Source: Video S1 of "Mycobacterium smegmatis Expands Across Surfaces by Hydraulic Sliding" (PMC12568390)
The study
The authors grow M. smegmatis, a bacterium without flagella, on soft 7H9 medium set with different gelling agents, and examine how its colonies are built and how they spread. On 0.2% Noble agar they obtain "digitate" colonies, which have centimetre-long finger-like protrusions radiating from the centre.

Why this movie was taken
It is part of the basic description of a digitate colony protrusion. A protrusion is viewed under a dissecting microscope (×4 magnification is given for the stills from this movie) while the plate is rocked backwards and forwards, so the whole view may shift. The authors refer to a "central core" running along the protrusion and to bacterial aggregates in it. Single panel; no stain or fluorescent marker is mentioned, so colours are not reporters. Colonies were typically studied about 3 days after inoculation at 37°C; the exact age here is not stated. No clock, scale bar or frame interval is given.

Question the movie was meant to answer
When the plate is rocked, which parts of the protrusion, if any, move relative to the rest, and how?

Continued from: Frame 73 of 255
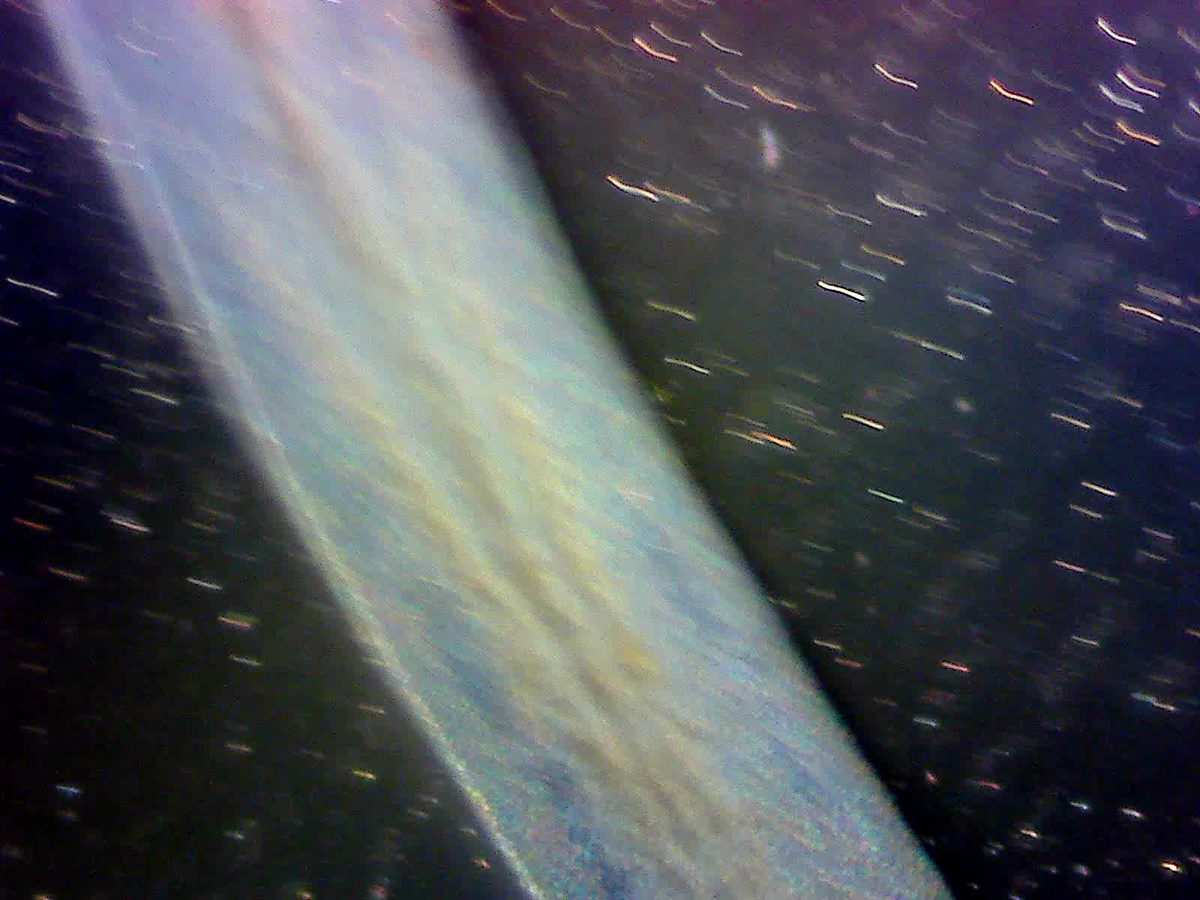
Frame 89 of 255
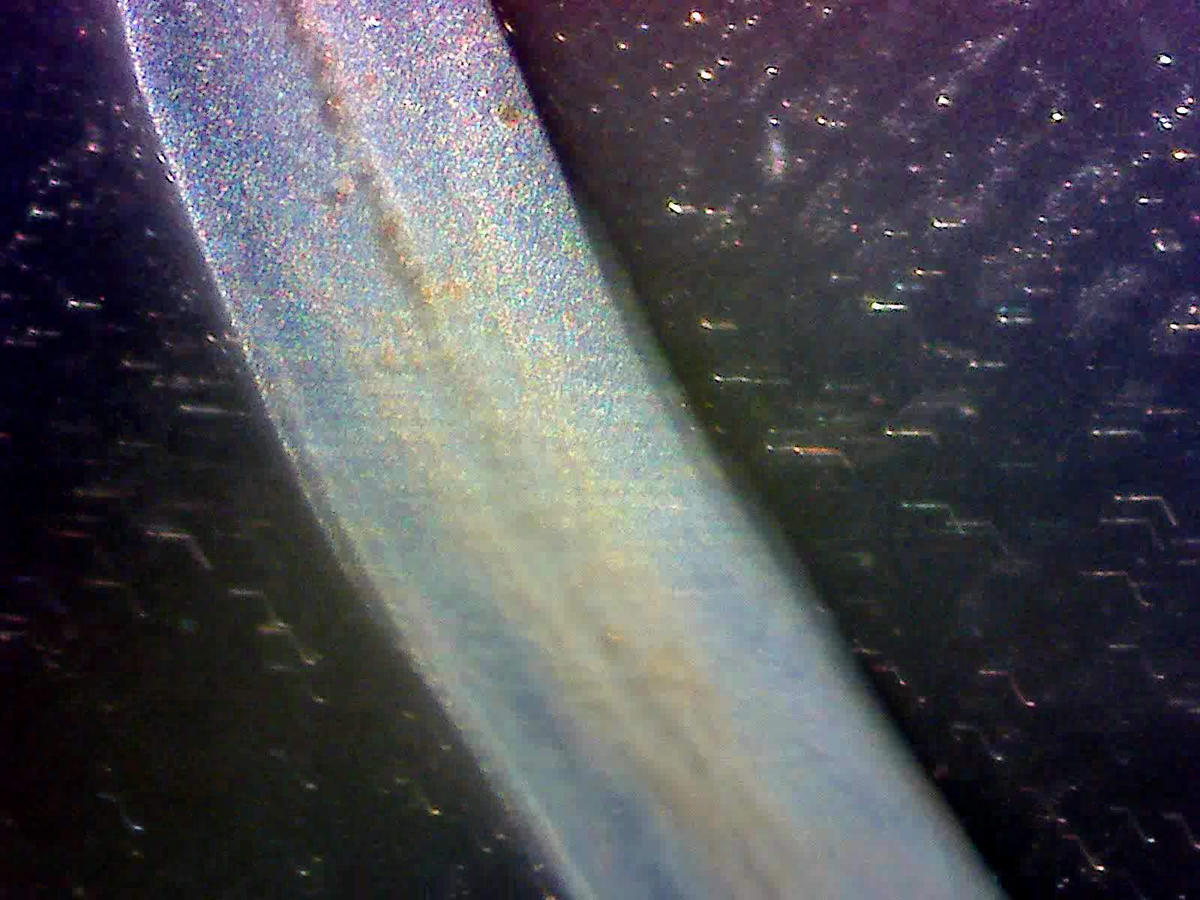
The core slides again while the plate is at rest, so liquid in the channel keeps carrying it after the plate has stopped. With the margins fixed, the large aggregate glides toward the end with the side strands, moving about a fifth of the finger's width and slowing until it stops. That decay fits fluid settling to a new level under tilt, resisted by viscous drag. A small clump travelling beside the aggregate moves slightly less and also stops.

Another clump just beside the core hardly moves, as does the small marginal aggregate, so the mobile lane is narrow here or these clumps are attached. The aggregate's compact mass ends as a tuft beside the strand, probably because it swivels or loosens, though part of it may have left focus.

The sheet's granules stay exactly in place throughout the glide, including those above the core, so the core slides beneath a stationary film. At the end the plate starts moving again, blurring the far part of the finger before any core response can be seen.

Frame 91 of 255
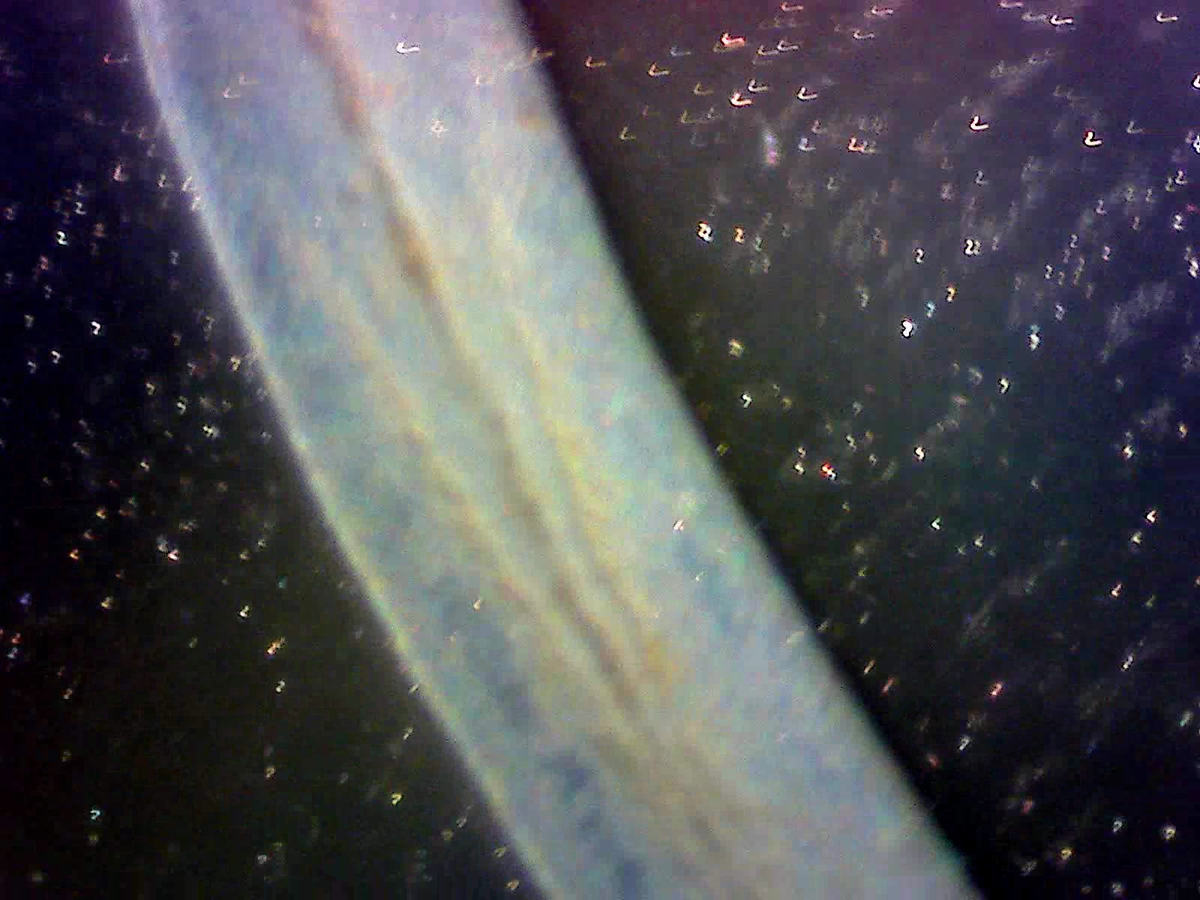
The core is now carried along with the plate, with no clear slip along its channel. The plate jolts one way and partly back, yet a core clump and the small marginal aggregate shift together by almost the same amount. Any slip is smaller than the motion blur, less than about a tenth of the finger's width.

A core sliding freely by its own inertia should lag at each jolt, so this supports viscous drag in a shallow liquid layer coupling the clumps to their surroundings. The longer slides probably need tilt that lasts long enough to drive the liquid, although two frame steps may be too short to reveal a delayed flow.

The core remains a continuous strand flanked by the side strands, so its links hold. Its beads and the sheet's granules look smoothed only because motion blurs them; this is not evidence of clumps merging or cells realigning.

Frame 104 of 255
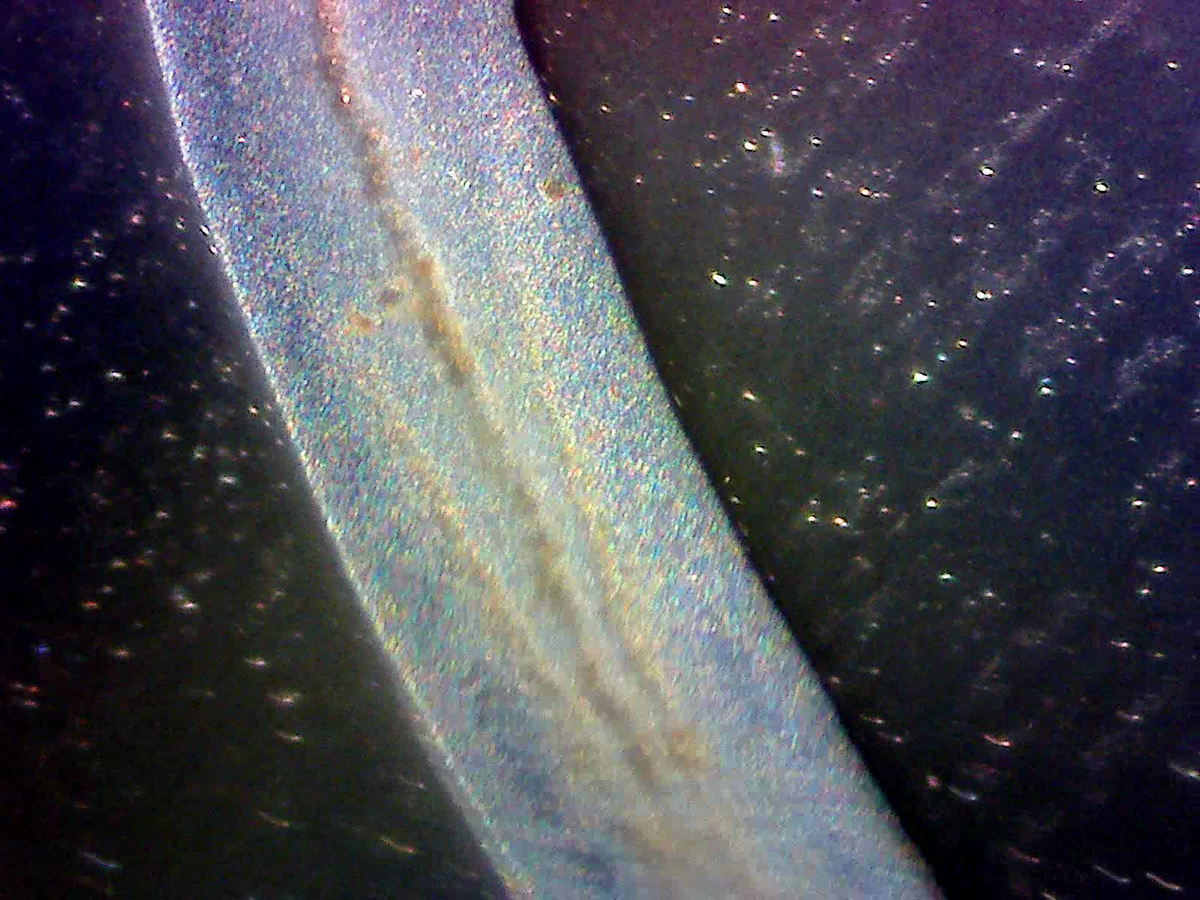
The core goes through another reversal, again confined to the central lane. It first slips slightly, at most, away from the end with the side strands, while a large clump enters view at the side-strand end. The core then slides toward that end by about a fifth of the finger's width, partly with the agar specks nearly still, and that clump leaves view, as expected of liquid draining the other way under tilt.

The small marginal aggregate and the amber clump among the side strands also shift out and back against the agar specks. The sheet's granules shift with them by the same amount, so this is the whole finger seen at a changing angle rather than slow fluid near the edge. Both aggregates stay fixed within the finger, as would attached cells.

As the core slows, two small clumps beside it change arrangement, one overtaking the other, probably by swinging on a loose tether. The film over the core shows no rearrangement.

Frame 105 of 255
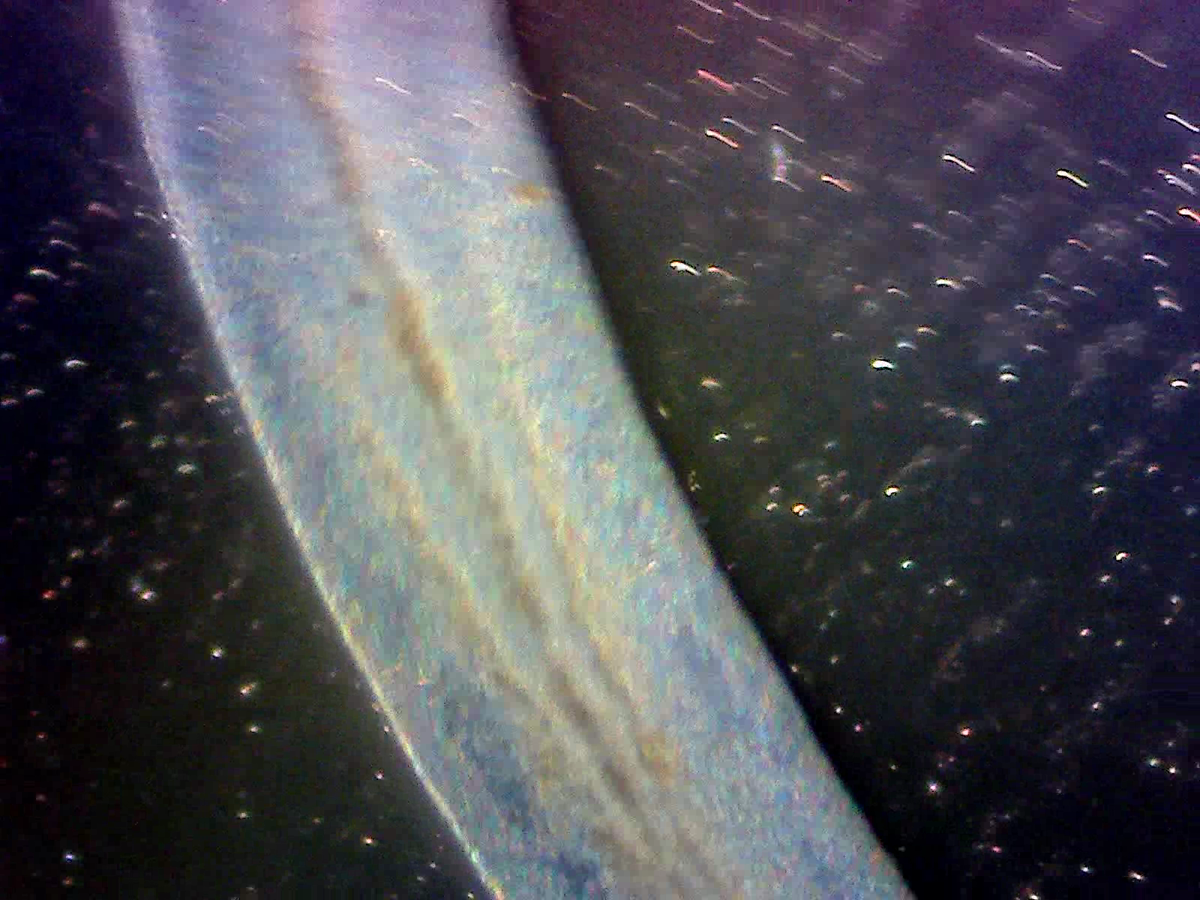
The core slips again toward the end with the side strands as the plate moves, so it probably continues the return flow and has not come fully to rest. After allowing for the shift of the finger itself, the dense amber stretch of the core advances along the finger by roughly a tenth of its width. The small dark clump beside it advances less, so the core draws ahead of it. That change in spacing makes blur alone an unlikely explanation, though the exact distance is uncertain.

The small marginal aggregate keeps its place in the finger. The faster core fits liquid moving along mid-channel, with drag or looser tethering holding back the clump alongside. The margins travel with the plate. The core stays continuous, and the second small clump's fading is probably blur, not dispersal.

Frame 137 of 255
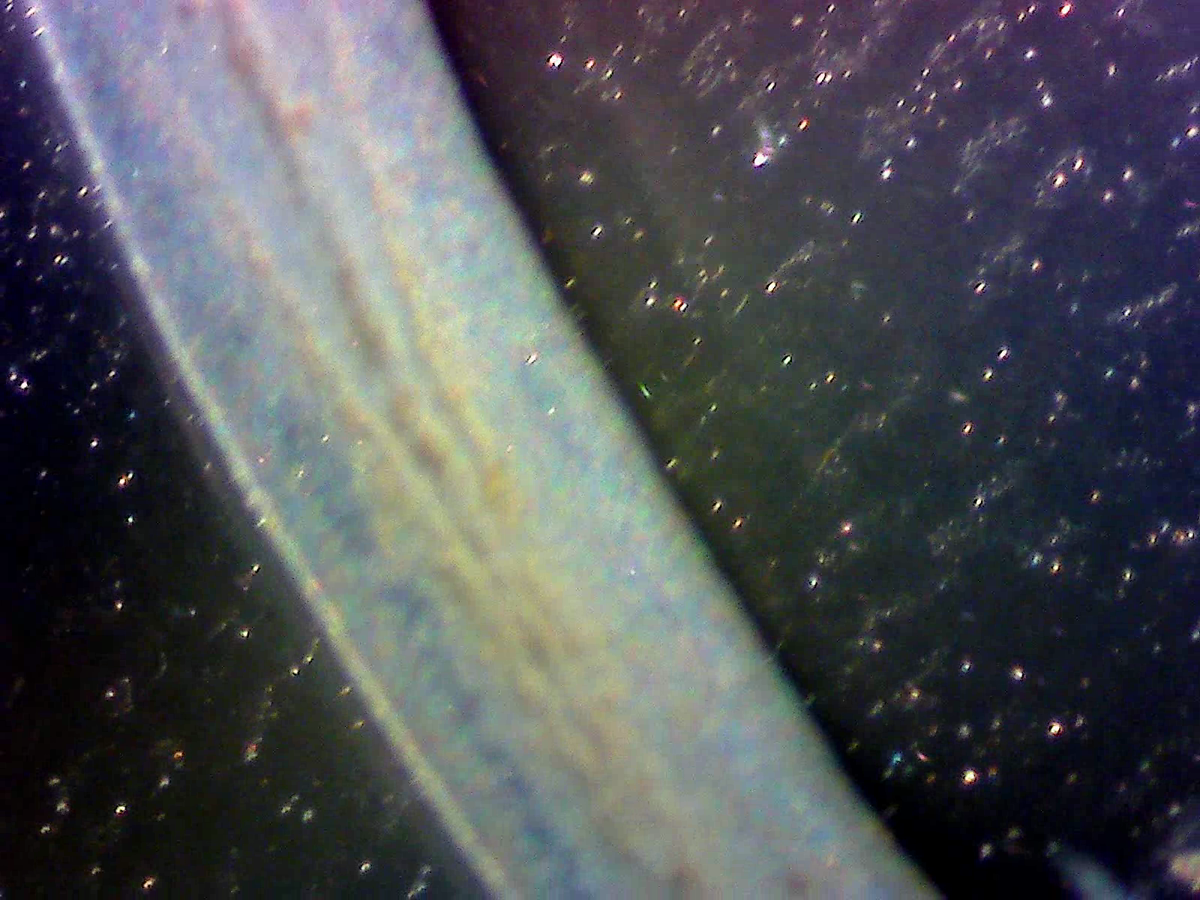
The core completes another out-and-back slide, again as expected for liquid reversing in the channel under tilt. It first runs on toward the end with the side strands, continuing the earlier slip and bringing a large aggregate into view, which advances by about half the finger's width. The flow then turns: the large aggregate drops out of view, and an elongated core clump retreats by roughly a fifth of the width while the plate is almost still. A group of amber clumps travels much farther. It emerges from among the side strands and runs back alongside the strand by about four-fifths of the finger's width, fastest at first and then slowing. Neighbouring material thus moves at very different rates, as expected if loose clumps ride the liquid while the strand is held back by its links.

Although it juts sideways, the large aggregate travels with the strand, so it is probably tethered to it, and the core stays continuous.

The small marginal aggregate and the fixed amber clump among the side strands keep the same spacing until the plate's shift carries the former away, as expected if both are attached.

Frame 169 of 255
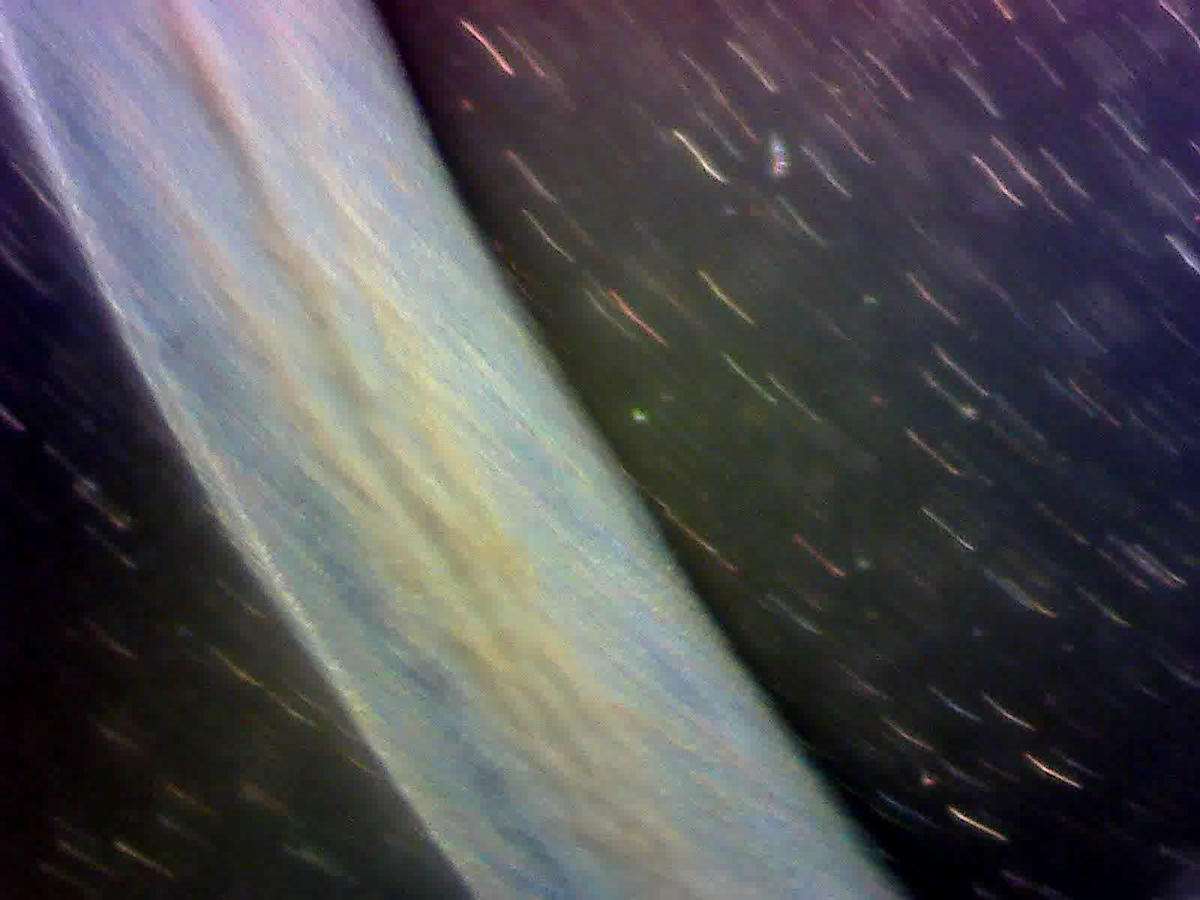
The core slides again toward the end with the side strands after the last retreat, as expected if sustained tilt drives the liquid and drag otherwise couples the core to the plate. For part of the plate's movement, clumps beside the strand, the small marginal aggregate and the amber clump among the side strands shift together. A compact clump beside the core meanwhile advances within the finger by about a third of its width, in steps. As the plate is then carried a long way, a pair of clumps occupies the core, lying no farther toward the side strands and perhaps slightly farther from them. The slide has therefore probably ended and may have partly reversed, although I cannot be sure this is the same material. By the current frame the core seems to travel mostly with the plate again, within the blur.

The marginal aggregate and amber clump keep their spacing, which strengthens the case that they are attached. The strand shows no clear break, so its links probably hold.

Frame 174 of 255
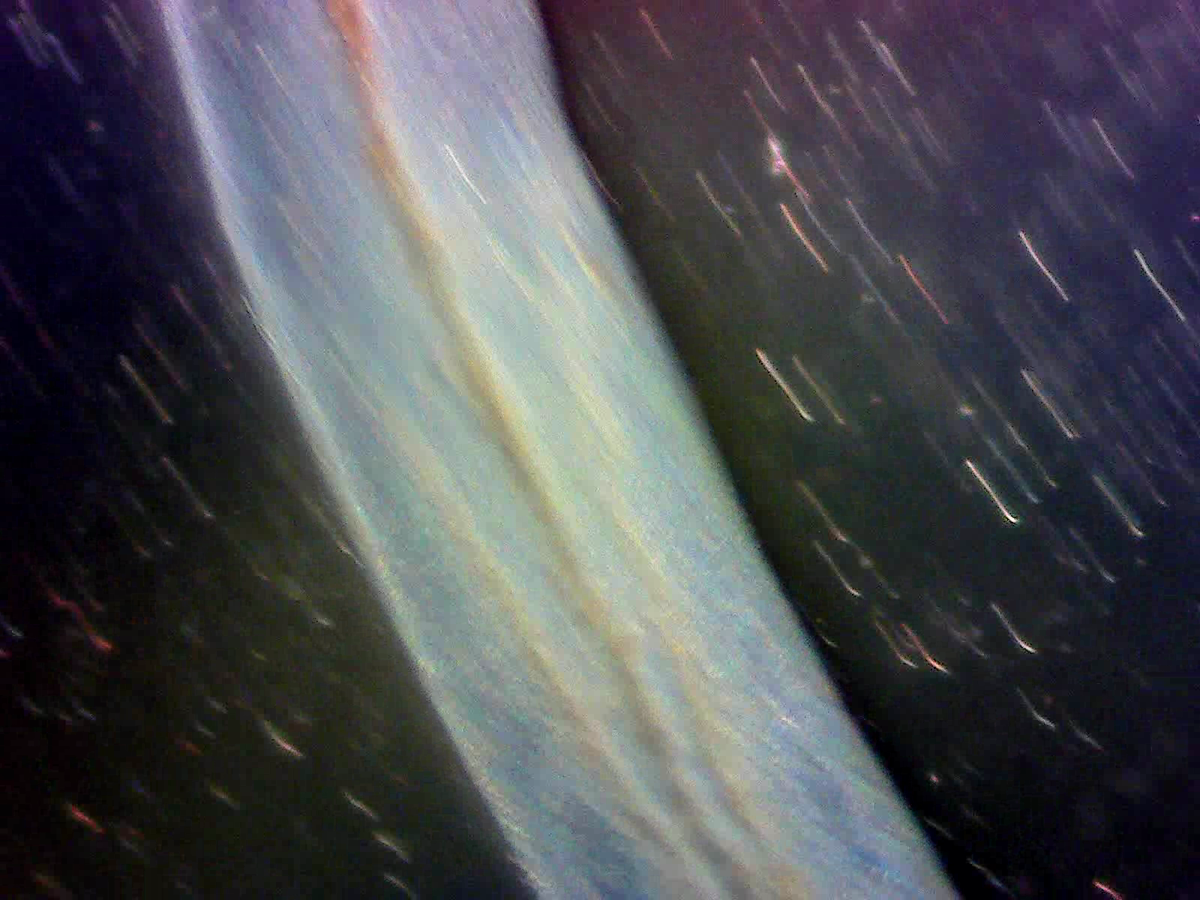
The core now travels mostly with the plate, so the slide seen earlier has probably died away, with viscous drag again coupling the clumps to the liquid and channel walls. As the plate slows and then moves on, a clump in the core and a swelling farther along the strand keep nearly constant spacing while they shift by about as much as the margins and agar specks. Any slip relative to the amber clump is under about a tenth of the finger's width, too small to trust through the blur.

When the plate is nearly still, the core shows a stepped joint, where a smooth stretch ends beside a rounder, beaded one. I was therefore too confident that the strand had no break. The two pieces stay together as the plate speeds up, so they are probably tethered by cohesive cells, though shared flow could also keep them together. The core's smoother look now is blur, not clumps fusing.

